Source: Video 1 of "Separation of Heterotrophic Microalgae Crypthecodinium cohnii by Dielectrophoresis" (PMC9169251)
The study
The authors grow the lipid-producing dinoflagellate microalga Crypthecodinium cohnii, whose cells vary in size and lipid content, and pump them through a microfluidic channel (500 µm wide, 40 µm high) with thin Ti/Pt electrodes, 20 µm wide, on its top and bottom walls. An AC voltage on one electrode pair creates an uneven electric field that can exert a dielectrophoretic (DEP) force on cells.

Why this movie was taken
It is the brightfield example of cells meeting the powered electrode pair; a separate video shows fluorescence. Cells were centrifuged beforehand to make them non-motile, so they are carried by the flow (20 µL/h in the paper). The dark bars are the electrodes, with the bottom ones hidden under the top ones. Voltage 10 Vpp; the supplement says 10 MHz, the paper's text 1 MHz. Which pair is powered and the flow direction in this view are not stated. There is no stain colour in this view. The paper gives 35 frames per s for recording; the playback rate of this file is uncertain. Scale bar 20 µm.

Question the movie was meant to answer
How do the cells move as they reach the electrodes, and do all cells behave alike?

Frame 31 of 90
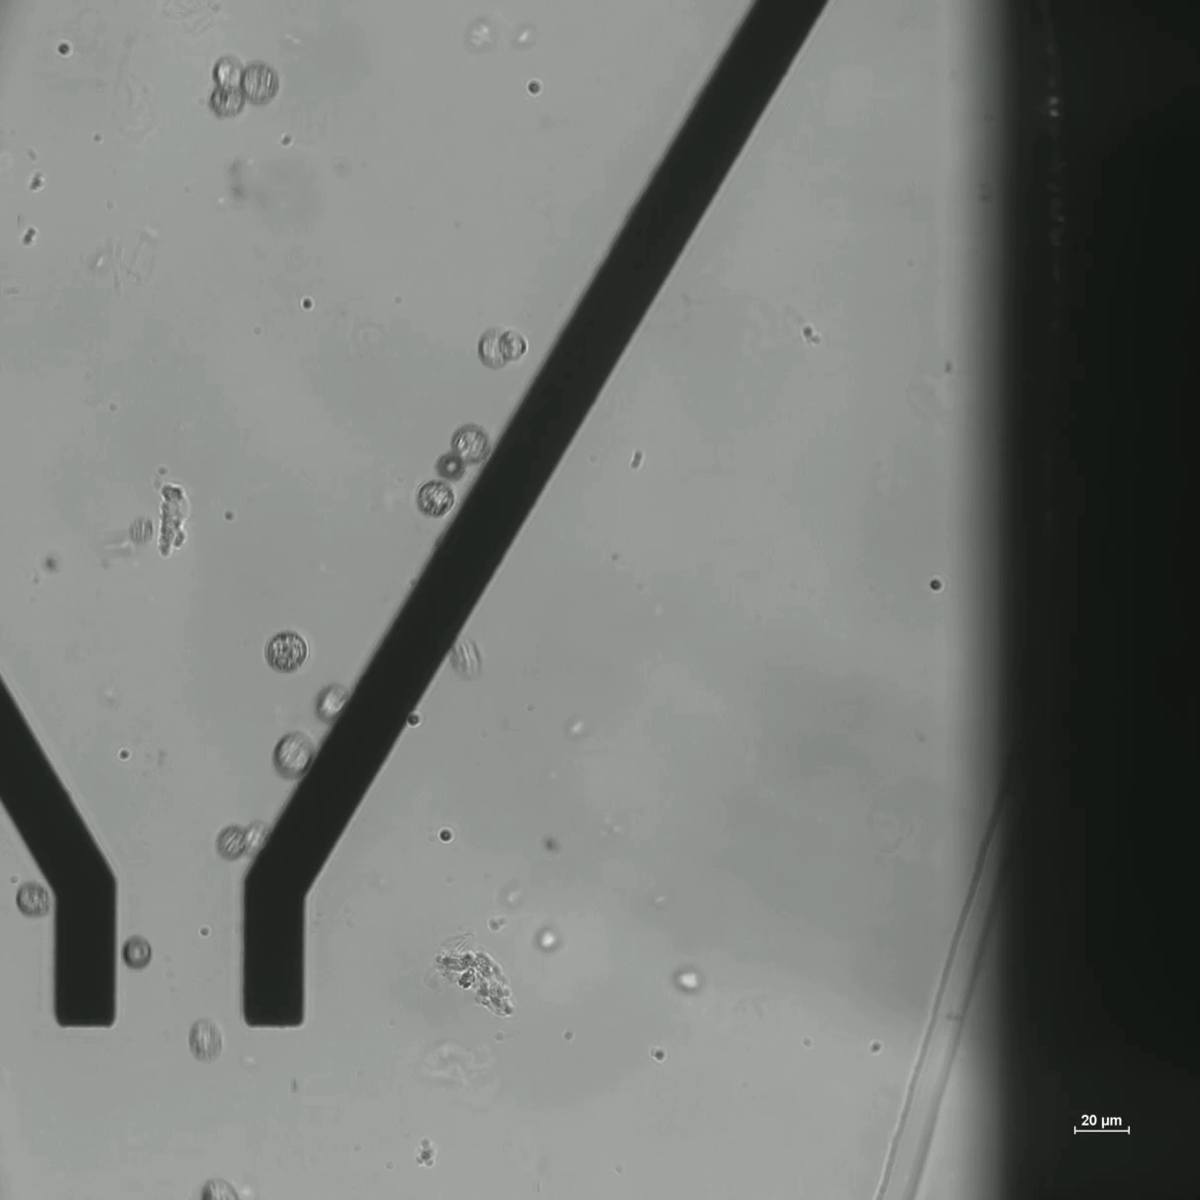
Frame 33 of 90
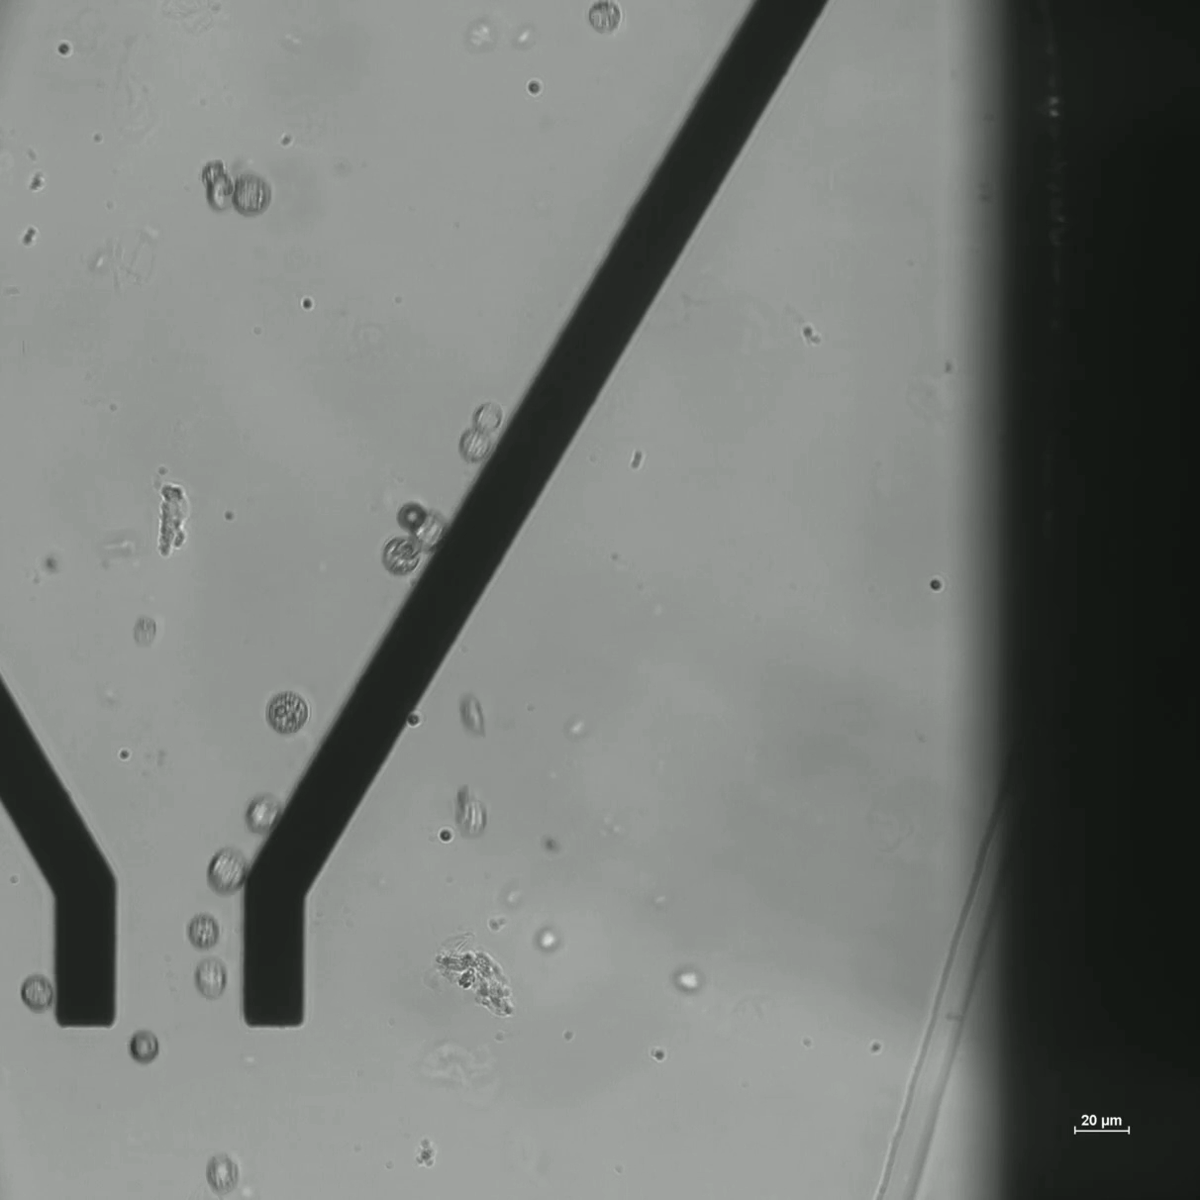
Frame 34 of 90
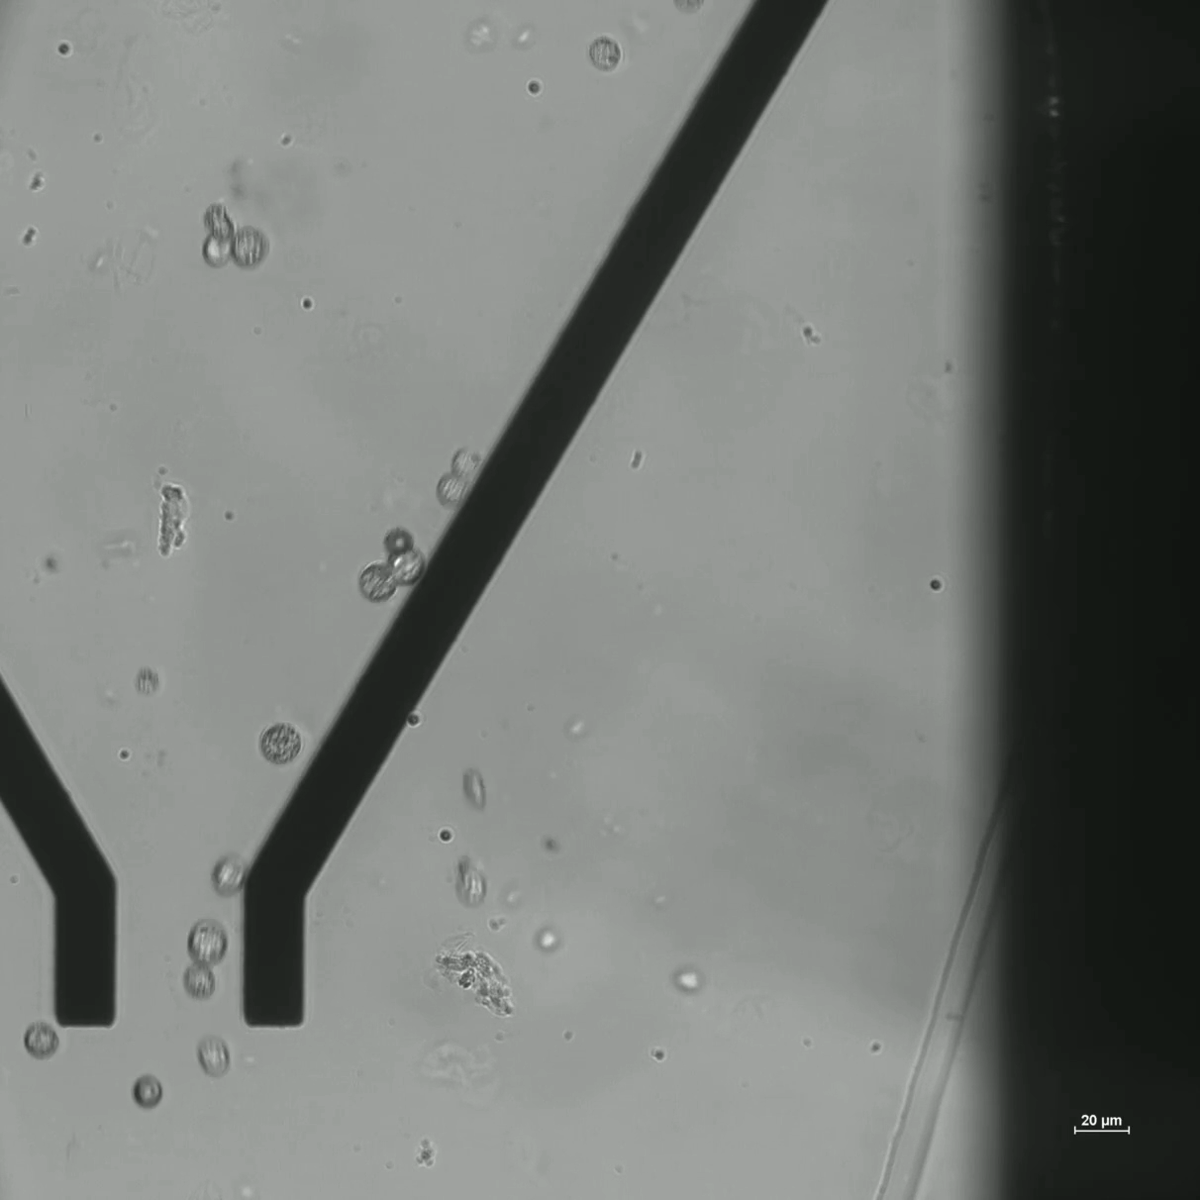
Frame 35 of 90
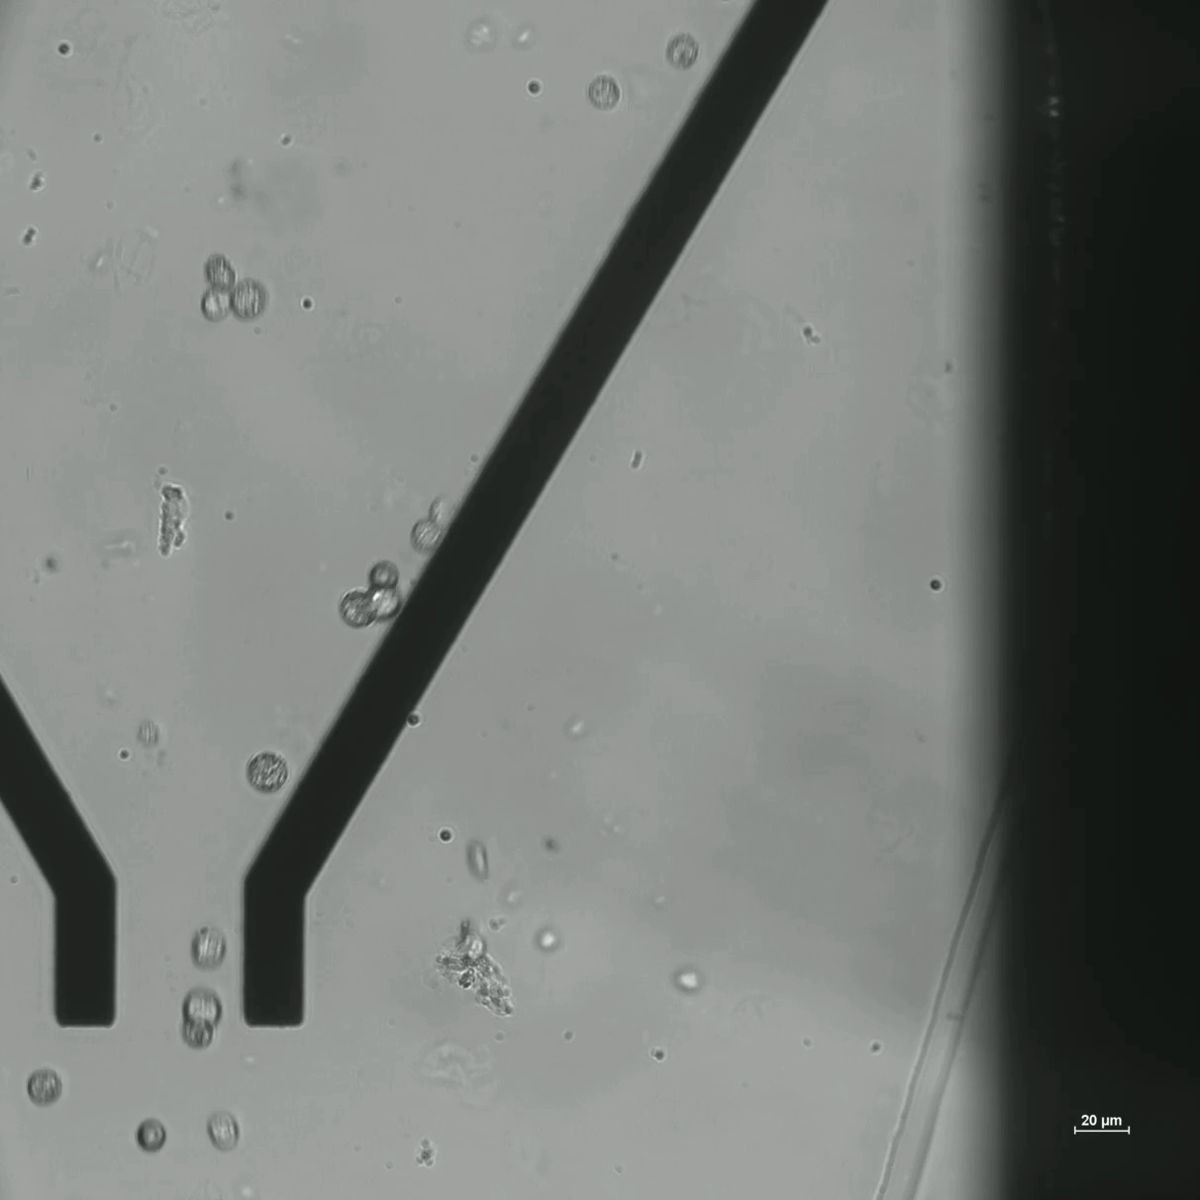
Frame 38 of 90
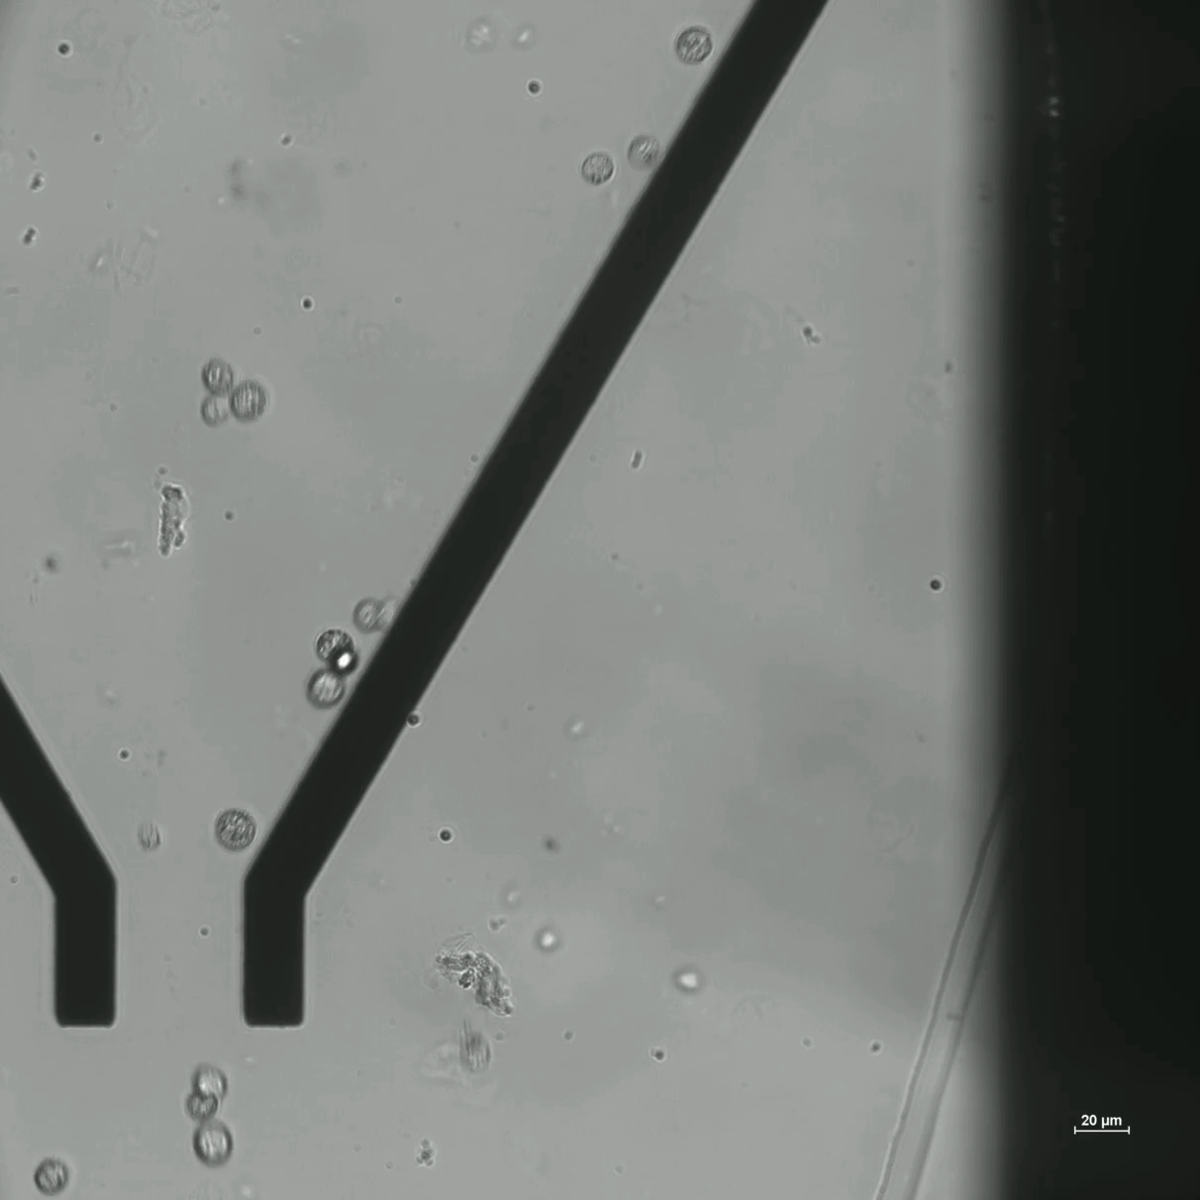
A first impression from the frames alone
Leaks through the guiding electrode recur at one stretch instead of along its length. Frames: blurred cells emerge beyond the arm at 31-33, 46, 59, 67-69 and about 79. Nearly all first slid along the arm and sank under the metal in the same middle stretch, leaving on closely spaced downstream lines. Two fast cells about 14 µm across dipped deepest there (72-77), then eased back out and stayed guided. Inference: the negative-DEP barrier is weakest there, through a metal or coating flaw or a top/bottom misalignment, so part of the apparent sorting by cell property could be sorting by place. Alternative: fast mid-height cells sink progressively and simply reach their limit after a similar sliding distance.

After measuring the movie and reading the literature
Most electrode leaks cluster, but not only there
In this clip 8 of 9 cells seen slipping under the guiding electrode did so along one short stretch, but 3 of 7 in the second clip slipped elsewhere, and the cause of the clustering cannot be told from these movies.

Cells carried onto a slanted, powered electrode are repelled at its edge and slide along it until they round the tip or slip through. The first reader saw slips recur at one stretch and inferred a weak place in the electrode. The decisive tests, uniform beads from several entry points and imaging of the bottom metal, cannot be run on these movies.

Seen: 8 of 9 distinct crossings in frames 31-79 come out in one set of lanes, about 65-100 µm from the tip across the channel. All six that could be traced back had slid first. On review I weighted this by where cells actually slide. The middle stretch holds 19% of the sliding path, 25% for fast cells, so 8 of 9 is more than exposure gives. This counts against my first reading that the lanes mainly reflect which cells arrive where. The window was chosen after seeing the data.

The place is not exclusive. One crossing is far upstream, and faint tiny cells pass straight through elsewhere. In Video 2, on the same field, 4 of 7 leaks are at this stretch and 3 are not.

Cause is untested. A marginal balance of drag and repulsion is still my leading account, at about 45%: five leakers slid faster (median 64 px/frame) than 18 guided cells (about 46), although 5 of the 18 overlap, and 3 of 4 leakers were already closing on the metal upstream of the stretch while the fourth was not. Height in the channel was not measured. Equal sliding distance fails: lengths vary 4.5-fold, and two cells meeting the arm far apart sank together. A broad, mild mid-arm weakening (25%) fits the tight sink points and the three guided cells that dipped and recovered. A sharp flaw or misalignment (15%) shows no sign in the visible outline, but a hidden fault remains possible. Crowding may contribute: four of the eight leave as pairs.

The paper plots the band (Fig. 10A) and a voltage series (Fig. 7B) in which cells leak along most of the arm at 8 Vpp and none visibly at 12. I could not confirm that those panels show the same arm and chip. I found no discussion of crossing position in the text read or the supplement. The nearest outside paper opened, PMC7570220, already describes passage when drag wins, at engineered weak gaps and beyond them. What is left is a small count on one plain arm: a local case of a known effect.

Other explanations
1. Broad mid-arm weakening of the barrier or local change of flow, about 25%. For: exposure test; small scatter of sink points; slow guided cells' median gap 24-29 px at y 300-600 against mostly 30-32 px above and below, 35 px near the tip; dips of three guided cells near y 550. Against: 3 of 7 leaks elsewhere in Video 2; different cells fill each bin; a slower guided cell had its minimum at y 792 instead.
2. Fixed local flaw or top/bottom misalignment, about 15%. For: same clustering, 4 of 7 in Video 2 against a 20% share of near-edge detections (p 0.03; the sink of one is inferred). Against: visible outline straight (residual SD 0.5 px) and 71-72 px wide along the arm, no step; leaks elsewhere; 8 Vpp panel. A hidden bottom-metal or coating fault was not tested.
3. Cell-cell interaction or crowding, about 12%. For: 4 of 8 clustered leakers leave as pairs (31/32, 58/59), frames 26-31 crowded. Against: the other 4 look single.
4. Artefact, about 3%: duplicates were removed and emergent cells are plainly visible.
Needed and not possible here: uniform beads at several entry points, a second chip, bottom-electrode imaging, a field-off run on this field.

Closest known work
Nearest opened outside paper: PMC7570220 (passages), slanted top-and-bottom nDEP electrodes. Same: cells slide when nDEP balances drag and penetrate when it does not; RBCs pass at deliberately weakened gaps, and 'some RBCs were passed through the region except gaps'. Differs: engineered gaps, blood cells.
PMC9169251 (source, opened): plots the leak band (Figs 7B, 10A), does not analyse its position.
PMC7366698 (passages): tilted planar electrodes, effects of voltage, size, height and angle; the passages read have no leak-position map.
PMC6853802, PMC7232385: search entries only, not opened.
Left as new: only a count of leak positions against exposure on one plain arm (8 of 9; 4 of 7), without an established cause. Boldt et al. 2021 (bead tests of the flow cell) was not found, so bead evidence may exist.

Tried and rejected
Equal sliding distance as sole rule: rejected, 93-417 px, n=6. Leaks simply following the number or speed of sliding cells: came out against (8 of 9 against 19-25%), so my earlier weighting of stream composition was lowered. Visible misalignment: no sign. Uniform-arm binomial (V1 10 of 12, p 2e-5; V2 4 of 7, p 0.054) ignores exposure; KS p 0.12 and 0.45. Inward drift in every leaker: failed, 3 of 4. Speed as a clean divider: failed, 5 of 18 guided cells overlap. V2 detections near x 890-1000 were compression blocks, discarded. Fig. 7 could not be registered to the movie. Faint cells entering at x about 413 and 443 could not be followed with certainty. The sliding filter missed leaker F (too few samples), and 9 of 27 other sliding tracks were not followed to y 820.

